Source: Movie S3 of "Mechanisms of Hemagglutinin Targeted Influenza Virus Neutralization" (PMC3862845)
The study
The authors mix fluorescently labelled influenza viruses with labelled human antibodies against the viral surface protein hemagglutinin, add them to live cells, and follow single particles to learn how such antibodies act on the virus.

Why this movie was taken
It is a control. H1N1 virus (A/Puerto Rico/8/1934) was pre-incubated for 1 h with CR8020, an antibody specific for Group 2 influenza A viruses such as H3N2, used here as a non-binding control. The mixture was put on live MDCK (canine kidney) cells for 15 min, then neuraminidase was applied to remove viruses still outside. Red: virus (R18 membrane dye). Green: antibody (Alexa Fluor 647, false colour). Blue: nuclei (Hoechst). White: microtubules (TubulinTracker, according to the methods; this caption does not name it). Single merged panel, 40X objective, about 33 min after adding the mixture. The methods give 4 frames/s, alternating between two channels, for 3-5 min; the exact interval and scale of this file are not stated.

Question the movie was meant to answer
Which of the labelled components, virus and antibody, are seen in the cells, and how do they move?

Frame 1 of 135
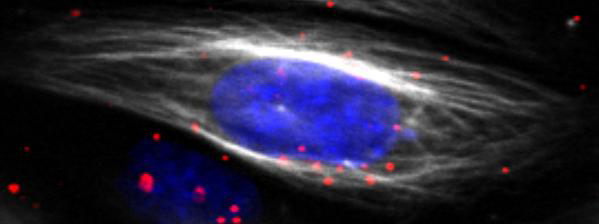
This MDCK cell has probably taken up influenza particles, which lie in its cytoplasm about half an hour after exposure. In known infections, hemagglutinin binds sialic acid on the cell surface, the cell engulfs the virus, and dynein and kinesin carry the endosome along microtubules, with a net drift toward the nucleus. As the endosome acidifies, hemagglutinin refolds and fuses the viral and endosomal membranes, spreading the R18 dye. CR8020 recognises the stem of Group 2 hemagglutinins, so it should not bind this Group 1 H1 virus. The control asks whether virus enters without antibody and moves normally.

The elongated cell's microtubules run lengthwise and bundle tightly along both flanks of its nucleus. R18 puncta are scattered across the cell, with several gathered beside one nuclear flank, where endosomes commonly collect; one sits directly on a microtubule bundle. None shows obvious antibody signal, consistent with CR8020 not binding. The neighbour's microtubules are barely labelled, yet larger R18 spots overlie its nucleus, perhaps several viruses in one endosome, or virus aggregates. Neuraminidase treatment favours internalised virus, but a flat view cannot exclude particles left on the surface, and one frame cannot show transport or fusion.

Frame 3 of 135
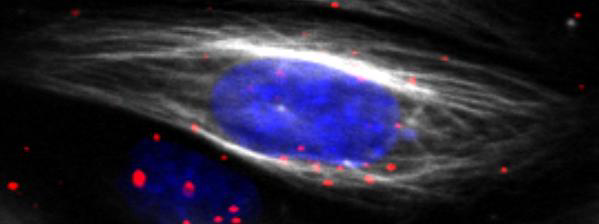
Virus-carrying compartments are already behaving differently from one another. Over the neighbour's nucleus, the two largest R18 structures travel the same way, toward the nuclear end away from the smaller cluster, while that cluster hardly moves. Only other particles can serve as a reference, because the nuclear and microtubule images do not change between frames. The still cluster makes stage drift an unlikely explanation, and diffusion is a poor fit, since large bodies should wander least. They may be endosomes hauled by motors along microtubules too weakly labelled to see, or material carried together by a flow of the surface membrane above the nucleus; two steps cannot decide.

In the elongated cell, particles gathered along the nuclear flank stay within a small distance of their starting points, as if docked or confined. One beside the opposite bundle shifts slightly onto it, and another nearby moves a short way along it, hinting at transport. Others step out and back, more like jitter. All keep compact R18 signal without visible antibody. Compactness neither shows nor excludes fusion, since dye spread through one endosome would still look like a spot.

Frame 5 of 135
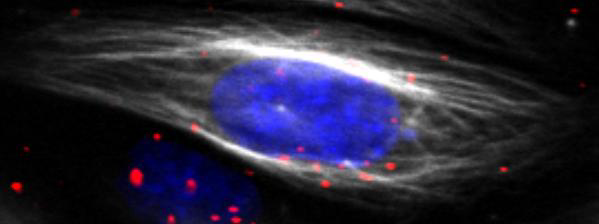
The virus-carrying bodies over the neighbour's nucleus now move independently. The largest edges a little further the way it was heading, while the second first steps in the opposite direction and then comes partly back. This corrects my earlier idea that a surface flow might carry them together; separate endosomes pulled by opposing motors, or loosely tethered, fit better. The second body keeps a bright part and a dimmer lobe, perhaps two joined compartments.

In the elongated cell, a faint particle beyond the thick bundle advances in two successive steps the same way, roughly along the microtubules, the best candidate so far for motor-driven transport. One on the opposite flank creeps along its bundle and looks stretched in that direction. Between the cells, a dim particle barely moves, then vanishes as another appears well along the border: either a fast run or two particles changing focus. Most others stay confined, and none shows visible antibody signal.

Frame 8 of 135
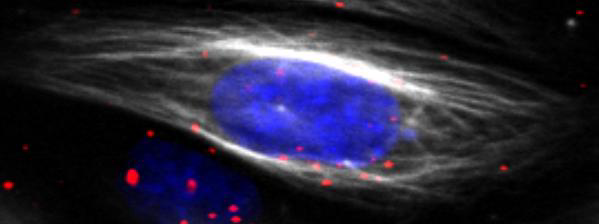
Motor-driven transport now seems the better explanation for the faster viruses, because some particles run along microtubules and reverse while others stay parked. Along the border between the cells, a single dim R18 particle appears at successive points on roughly one line, first going one way, then back, ending with a long step beyond where it started. That favours the fast run I suggested earlier, probably with dynein and kinesin alternating, although without a known interval a virus drifting in the gap remains possible.

On the thick bundle, a particle creeps steadily inward along the nuclear flank. The faint one beyond it also reverses, so its earlier advance was not sustained. Beside the opposite flank, one elongated spot resolves into two that separate, more likely neighbouring endosomes parting than one dividing. The largest body over the neighbour's nucleus continues outward, while its companion hardly moves. Signals remain compact and without visible antibody, so neither membrane fusion nor CR8020 binding is apparent.

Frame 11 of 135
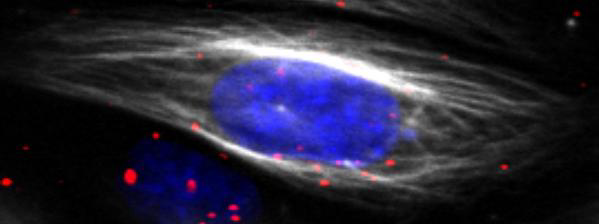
Individual viruses seem to keep moving in bouts along the cell's long axis, while others stay docked, as expected if motors engage and release each endosome separately. The dim R18 particle between the two cells turns back from its last long run, moving the opposite way parallel to the adjacent microtubule bundle, pausing, then stepping on. It is faint and smeared while displaced and compact during the pause, which could reflect movement during exposure or a focus change. A particle at the edge of the neighbour's nucleus holds, steps once the same way, then holds again. One seated on the bundle nearby stays put, so the cells are not shifting together.

Along the elongated cell's lower nuclear flank, one particle creeps steadily the opposite way; another beyond the nucleus edges outward toward the tapered end. Net travel is therefore not simply nuclear-directed, and both motor directions are probably active. The neighbour's largest body inches onward while its companion stays. Still no antibody signal or R18 spreading is apparent.

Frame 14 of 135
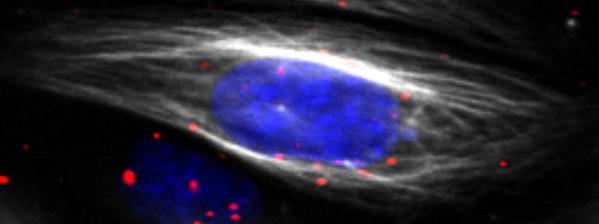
Reversible movement continues, so the border particle's advance was one bout rather than net delivery. This dim R18-labelled virus steps on alongside the microtubule bundle, holds compact for two frames, then falls back close to where it was, fainter and smeared again. Opposing dynein and kinesin on one endosome could produce this, as could a tethered particle swinging on its anchor. At the edge of the neighbour's nucleus, a particle steps out and returns, so its earlier step now looks more like confined jitter.

In the elongated cell, one particle moves from an upper microtubule toward the nucleus, blurring as if it also changes depth; its path crosses the dominant bundles, so thin unresolved microtubules or local diffusion are possible. At the opposite nuclear end, another moves slightly closer to the nucleus and brightens as it leaves the thickest bundle, whose near-saturated image hides part of its R18, so the brightening cannot be read as fusion dequenching. No antibody signal is evident on these particles, consistent with CR8020 not binding.

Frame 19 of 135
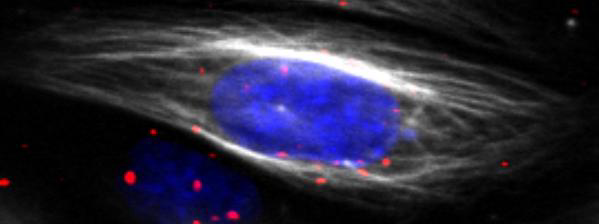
Two virus-carrying compartments over the neighbour's nucleus come together. Two R18 puncta, separate at the start, become one larger body within a single frame and stay joined through the next four, while a third small one remains beside it. Lasting union suggests endosomes docking or fusing with each other, which is distinct from viral membrane fusion. Stacking at different depths remains possible.

The border particle shuttles over the same short stretch, vanishing once on the way, so a tethered or locally trapped virus now explains it better than the bouts of long-axis transport I proposed. Slow directed movement persists elsewhere: the particle on the bundle creeps toward the nuclear flank, and another at the opposite nuclear end edges inward along that flank. Beside the upper bundle, one virus fades, partly recovers, then almost disappears as it crosses the brightest microtubules, whose near-saturated image hides R18, so neither a change of depth nor R18 loss through fusion needs to be invoked. The neighbour's largest body has stopped advancing. Antibody signal remains unapparent.

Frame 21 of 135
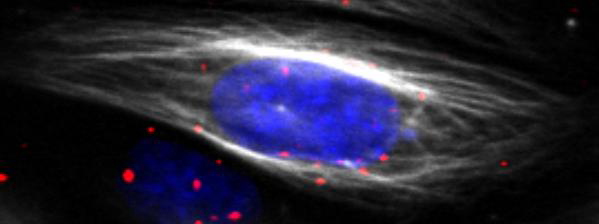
A virus that had been nearly invisible at the end of the upper microtubule bundle becomes clear again as it shifts outward to the bundle's edge, off the brightest microtubules. It is probably the particle that faded there earlier, because it reappears at the same place. Its return argues that the fade was masking by the near-saturated bundle rather than R18 loss through fusion, though a different virus arriving there would look similar.

The border particle advances in two successive steps parallel to the adjacent bundle. Because it has shuttled over this stretch before, the steps do not yet separate motor transport from a tether swinging. At the opposite nuclear end, the bright particle moves closer to the nuclear edge, mostly in the last step, continuing its inward trend. The joined body over the neighbour's nucleus remains single, favouring lasting association, while the largest body there edges outward slightly, so its stop was perhaps only a pause. No particle shows evident antibody signal, consistent with CR8020 not binding.

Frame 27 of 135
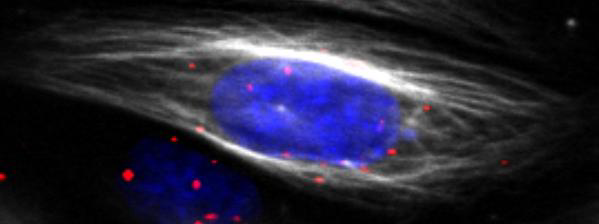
The joined body over the neighbour's nucleus comes apart, so I was wrong to favour lasting association. Its R18 signal stretches into a beaded row toward the small punctum beside it, and then most of the signal sits at that punctum's position, leaving a small remnant behind. Endosomes touching and swapping partners would explain this, as would separate bodies sliding past one another.

Along the cell border, one virus makes a longer run parallel to the bundle, interrupted by a single backward step from which it rebounds past its earlier limit. A dimmer one farther along moves the opposite way and then largely returns, so no common flow carries both. This net run revives motor transport, though only for the first virus.

In the elongated cell, one virus leaves the upper bundle's end among thinner microtubules. Another reverses its earlier approach and drifts away from the nucleus, while the bundle-seated one barely moves. No antibody signal is evident.

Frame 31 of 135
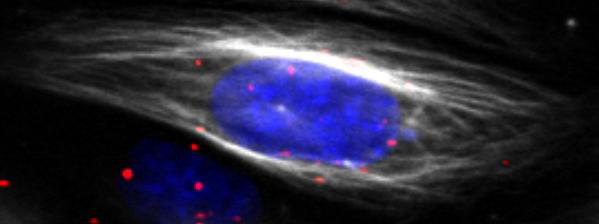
Two viruses moving along the cell border meet. One continues its outward run: its R18 signal advances at every step, one long stride and then shorter ones, always parallel to the adjacent microtubule bundle and without reversing. A tether should have pulled it back by now, so motor-driven endosome transport becomes the stronger reading. The dimmer virus ahead reverses toward it, and in the last frame the two spots coincide as one brighter, elongated spot carrying roughly their combined signal. The dimmer one has therefore not been lost; the two compartments have touched, or lie over each other at different depths.

In the elongated cell, the virus that had left the upper bundle's end returns to it, fading against the bright microtubules, so that departure was an excursion. Another jumps along the nuclear edge and then parks there; one beyond the opposite nuclear end waits, steps closer to the nucleus and holds. Over the neighbour's nucleus, the stretched body resolves into dimmer separate puncta, supporting transient contact. Antibody signal remains unapparent.

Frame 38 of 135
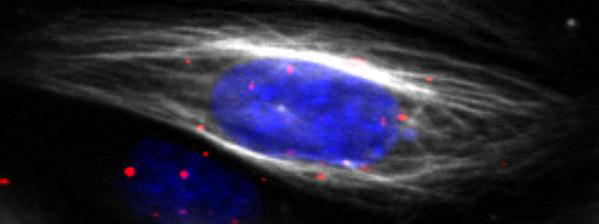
Motors appear to be switching on for several viruses at different times, now in the neighbour as well. The body over its nucleus that had sat beside the largest one stays put, then sets off toward it in steps that shorten. A smaller punctum follows the same way slightly later, and another has already run that way and stopped. Staggered starts, while the largest body stays parked, argue against a shared flow and suggest endosomes using common, weakly labelled microtubules.

At the border, the merged R18 spot resolves into its two viruses, so they touched or passed without staying joined. The dimmer one runs rapidly parallel to the adjacent bundle, then slows, while the brighter only creeps along. This outward run strengthens the motor reading.

In the elongated cell, the virus that had parked by the nuclear end travels around its edge and stops where fine microtubules meet, possibly near the organising centre. Antibody signal remains unapparent, and R18 stays compact.

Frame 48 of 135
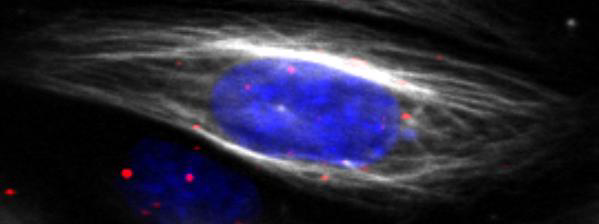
Viruses that had seemed to share a direction now part ways, so each compartment appears to be driven or released separately. Over the neighbour's nucleus, two small R18 puncta first step the same way by similar amounts, then slow; the leading one later doubles back toward its companion. Meanwhile the body that had approached the largest one retreats from it early in the interval, then mostly holds. This suits endosomes on common tracks switching between dynein and kinesin, although the puncta's paired first step alone could reflect local flow.

Beyond that nucleus, an outlying particle waits, jumps once and creeps onward in the same direction, again a pause followed by movement. The border runner appears far ahead once, then back near its earlier position, and finally disappears, so its outward run was not sustained.

Among the elongated cell's fine microtubules, a faint particle wanders back and forth across filaments, which looks less like transport on one track. The virus at the nuclear end stays parked, and antibody signal remains unapparent.

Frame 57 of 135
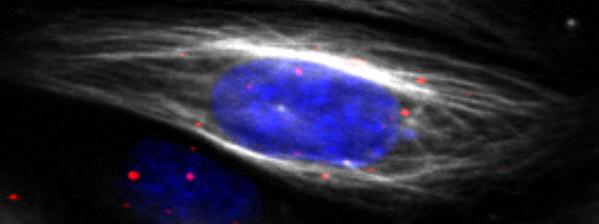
Viruses over the neighbour's nucleus are being moved separately. The two small R18 puncta that had shared a first step now part in opposite directions: one sets off toward the outer nuclear end, and the other leaves later in the opposite direction. That makes the local flow I left open unlikely. The largest body, which had crept outward earlier, holds, then reverses inward in growing steps, while its nearby companion stays put. Separate motor engagement fits best, though the tracks remain unseen.

In the elongated cell, a virus at the upper bundle's end advances outward in two bouts with a hold between, looking brighter as it clears the bundle's near-saturated image. A fainter one crosses the thinner microtubules, then turns and runs with them toward the tapered end, dimming, as if switching filaments. The virus at the nuclear end remains parked, so transport and docking coexist. R18 stays compact and no antibody signal is evident.

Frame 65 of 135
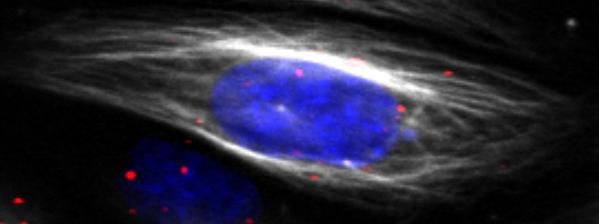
Viruses keep alternating between runs and holds, and some now retrace their tracks. At the upper bundle's end, one makes a fast outward stride, crossing to a neighbouring fine microtubule and dimming, then creeps partway back and settles, brightening again. That suggests a motor burst followed by opposing motor pull, with a change of depth. Along the opposite bundle, another moves back, returns, then backs off again over the same short stretch, so dynein and kinesin may be balanced there, or the endosome may be tethered.

Over the neighbour's nucleus, the largest body's inward reversal does not continue. Its companion, long stationary, steps once and holds, while the outlying particle steps the opposite way at about the same time, which rules out drift or shared flow. At the elongated cell's nuclear end, a small punctum moves out from over the nucleus to sit beside the parked virus, which itself later slides slightly along the nuclear rim, so it is loosely held rather than fixed. No antibody signal is evident.

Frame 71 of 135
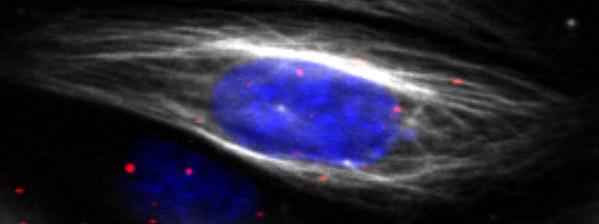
Opposing traffic over the neighbour's nucleus shows most clearly yet that each virus compartment moves on its own. Two small R18 puncta, probably the pair that parted earlier, approach from opposite sides: one advances almost every step, while the other waits and then moves mainly in one jump. They end beside each other but apart, without merging. A third at the nuclear edge holds, then runs steadily away. Meanwhile the largest body creeps along the nuclear rim, pauses, and resumes, and its companion shifts only in the last two steps. Different onsets and directions fit dynein and kinesin engaging separately, on tracks still unseen.

The border particle runs along the bundle, halts, then returns past its start before settling back near it, so motor reversal or a long tether both remain possible. In the elongated cell, the virus beyond the upper bundle resumes moving outward, with a brief dimming probably from depth change, while the parked one wobbles. Antibody signal remains unapparent, and R18 stays punctate.

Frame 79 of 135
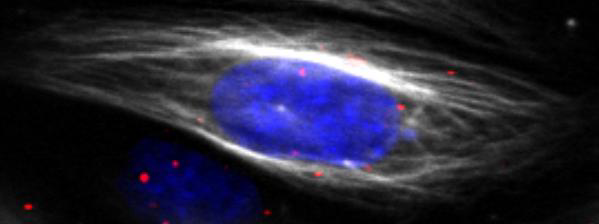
Several viruses in the neighbour move in a burst and then park, which suits motors that engage briefly before the endosome docks again. The largest R18 body holds still, then strides inward over the nucleus, creeps a little further and stops. Its companion leaves its own resting place in roughly the opposite direction, so the gap between them nearly halves, but they stay apart. The outlying particle jumps alongside the largest body's stride, in a similar direction, then holds before a small last step. That pairing could reflect a local pull on shared cytoplasm or tracks, weakening my earlier exclusion of shared flow, although the companion's path still argues against the whole cell shifting.

In the elongated cell, the virus beyond the upper bundle continues outward, then reverses past its starting point, consistent with dynein overtaking kinesin or a change of filament. The virus at the nuclear end only wobbles. R18 stays compact and antibody signal unapparent.

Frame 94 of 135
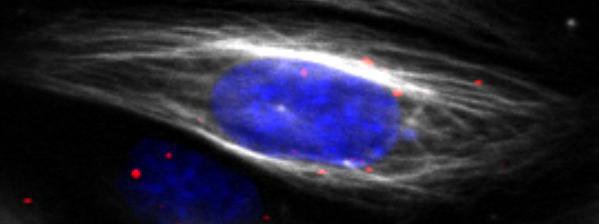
A parked virus is released, while larger virus-carrying bodies in the neighbour sway loosely together. At the elongated cell's nuclear end, the R18 particle that had wobbled in place slides along the nuclear edge in the final step, ending where the thick microtubule bundle begins. Another creeps steadily outward along that bundle, fitting slow motor transport. Beyond it, a virus seems to stride outward, dim, then brighten and hover, though a second particle entering focus is possible.

In the neighbour, the largest body and its companion move outward, return, then move outward again; a particle near the nuclear edge shifts roughly in step. This could be a common elastic pull from cytoplasm or tracks, but the match is loose: the companion's individual steps rarely coincide with the largest body's, and the outlying particle does not follow. Nuclei and microtubules never change in these images, so they are still references and cannot report drift; the elongated cell's different particle movements argue against it. No antibody signal is evident.

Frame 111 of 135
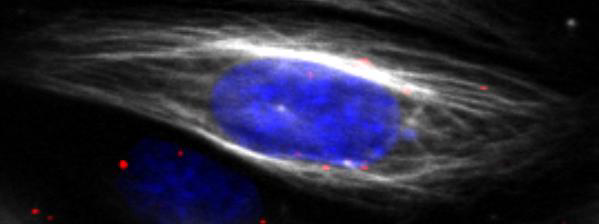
Viruses in the neighbour uncouple again. The largest R18 body runs outward past the nuclear edge in a sustained series of steps, then parks there, while the outlying particle first moves the opposite way and the largest body's smaller companion, near the upper nuclear edge, stays within a short range before stepping away late on. The shared elastic pull I proposed therefore cannot account for this interval; separate motor bouts followed by docking fit better. A faint particle comes in from beyond the imaged area and stays close to the outlying one without merging.

In the elongated cell, the virus I called released first falls back along the nuclear rim, returns, then shifts onto the thick bundle, where the bright microtubule image hides part of its R18 and makes it look faded; release took two attempts. Beyond the bundle, another shuttles outward and back twice, suggesting opposing motors or a tether. Two on the lower nuclear flank edge toward each other but remain apart. R18 stays punctate, without evident antibody signal.

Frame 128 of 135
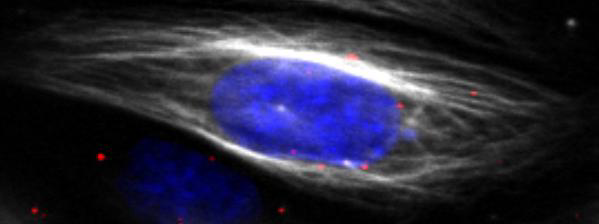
Viruses run and re-dock on independent schedules. In the neighbour, the largest R18 body stays parked at first, then strides outward from the nucleus in growing steps. Its former companion does the reverse, running the other way along the nuclear edge toward the cell border, then stopping before the large body departs. A third leaves the far nuclear flank, slows and turns partway back. Such staggered starts and stops fit separate motor engagement better than shared flow.

In the elongated cell, the virus I thought had been released slides back from the thick bundle to the nuclear rim, where its R18 is no longer hidden by bright microtubules, so that release failed and the rim probably still holds or recaptures it. Above, another holds on the bundle, then creeps inward along it. Beyond, a virus moves outward and dims, then runs back past its start over several successive steps. Because it can be followed throughout, this is probably one particle reversing, as if dynein overtook kinesin. Lower-flank viruses barely move, arguing against drift. R18 stays compact, and no antibody signal is evident, consistent with CR8020 not binding.

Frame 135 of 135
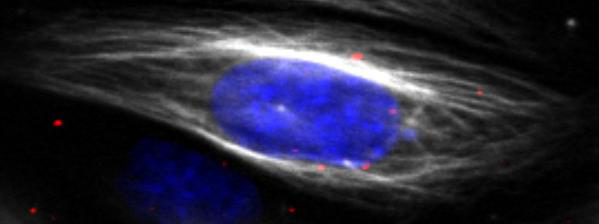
The movie ends with a strong motor-like run: the neighbour's largest virus-carrying body shifts slightly toward the nucleus and back, then accelerates away in its last two steps. Its R18 signal stretches along the path mid-run and is compact again afterward, as expected for motion during exposure rather than dye spreading. Its former companion, now at the cell border, steps along the adjacent bundle and then holds before this run begins, while a faint one glides over the neighbour's nucleus and dims, so bouts remain independently timed.

In the elongated cell, the upper-bundle virus reverses its inward creep and moves outward. The virus at the nuclear rim slips slightly inward over the nucleus, so a fixed rim anchor now seems less likely than loose confinement. Lower-flank viruses stay put.

Throughout, virus signal is mobile but antibody signal never becomes evident, consistent with CR8020 not binding H1. Separate motor bouts and docking probably explain the movement; membrane fusion was not seen.

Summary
In known infections, cells engulf influenza bound to surface sialic acid, and dynein and kinesin carry the endosomes along microtubules, with net travel toward the organising centre, until acid triggers membrane fusion (PMC5079570). About 33 min after exposure, these MDCK cells hold many compact R18-labelled particles, probably mostly internalised. The frame interval is unstated, so I give frame numbers.

From frames 1 to 19, most particles jitter or stay docked, while a few creep along bundles or shuttle. Most share a slight common shift, smaller than a spot, so the slowest creeps may include drift. One border particle makes a sustained run parallel to a bundle by frame 31, meets a dimmer one there, and parts from it at frame 32. Puncta over the neighbour's nucleus join at frame 15 and separate by frame 27. From frames 38 to 94, particles start, stop and reverse at different times, although some neighbouring ones sway loosely together before 94. From frames 94 to 135, the neighbour's largest body alternates parking with outward strides and ends well away from its nucleus, while its former companion runs the other way to the cell border. A virus near the elongated cell's nuclear rim stays loosely confined. Separate motor bouts and docking probably explain this mixture. I saw no clear membrane fusion, but R18-labelled X-31 virus fused after about 10 min on average in MDCK cells (PMC5079570), so some spots here may be endosomes already stained by fusion before filming.

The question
The movie largely answers it. Virus is seen with both cells throughout, but antibody signal is never evident: at R18 spots it is about 5% of the R18 signal, no more than display noise. In the study's matching movies, CR8020 with H3N2 (Movie S1) and CR6261 with H1N1 (Movie S2), antibody signal is comparable to R18 at the virus spots, while the other mismatched pair (Movie S4) is as blank as this one. This fits CR8020 not binding H1, although faint antibody below detection cannot be excluded and identical display settings are not stated. Virus movement is mixed: confined jitter, slow creep, pauses, reversals and fast runs, clearest in frames 27–38, 94–100 and 122–135. It shows no consistent net travel toward the nucleus. Motor transport is inferred, because the neighbour's tracks are barely labelled, the microtubule image is a still, and no motor was blocked. A flat view also cannot prove that every particle is inside.

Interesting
First, fewer R18 puncta are visible at frame 135 than at frame 1 (about 10 against 31), and total R18 signal falls smoothly to roughly a fifth, yet no dye spreading is apparent. Some parked spots fade in place, and Movie S4 fades too, so bleaching is likeliest; focus loss, unseen fusion or exit may add to it. I am confident of the decline, fairly sure of bleaching. Volume imaging of a second, protein-based virus label, with and without bafilomycin to block acidification, would help separate these.

Second, the neighbour's largest body parks beside the nucleus, then runs outward late (frames 94–135). It could be a recycling endosome or kinesin-driven cargo. The movement is clear, its identity a guess. Rab5, Rab7 and Rab11 markers, nocodazole and kinesin or dynein inhibition would test this.

Third, a virus near the elongated cell's nuclear end leaves and returns repeatedly (frames 38–135), staying within about a quarter of the nucleus's width of one spot, near where fine microtubules seem to converge. It may be held near the organising centre. I am moderately sure of confinement, less of the anchor. Live labelling of microtubules and centrosome would be needed, since the microtubules here are one still image.

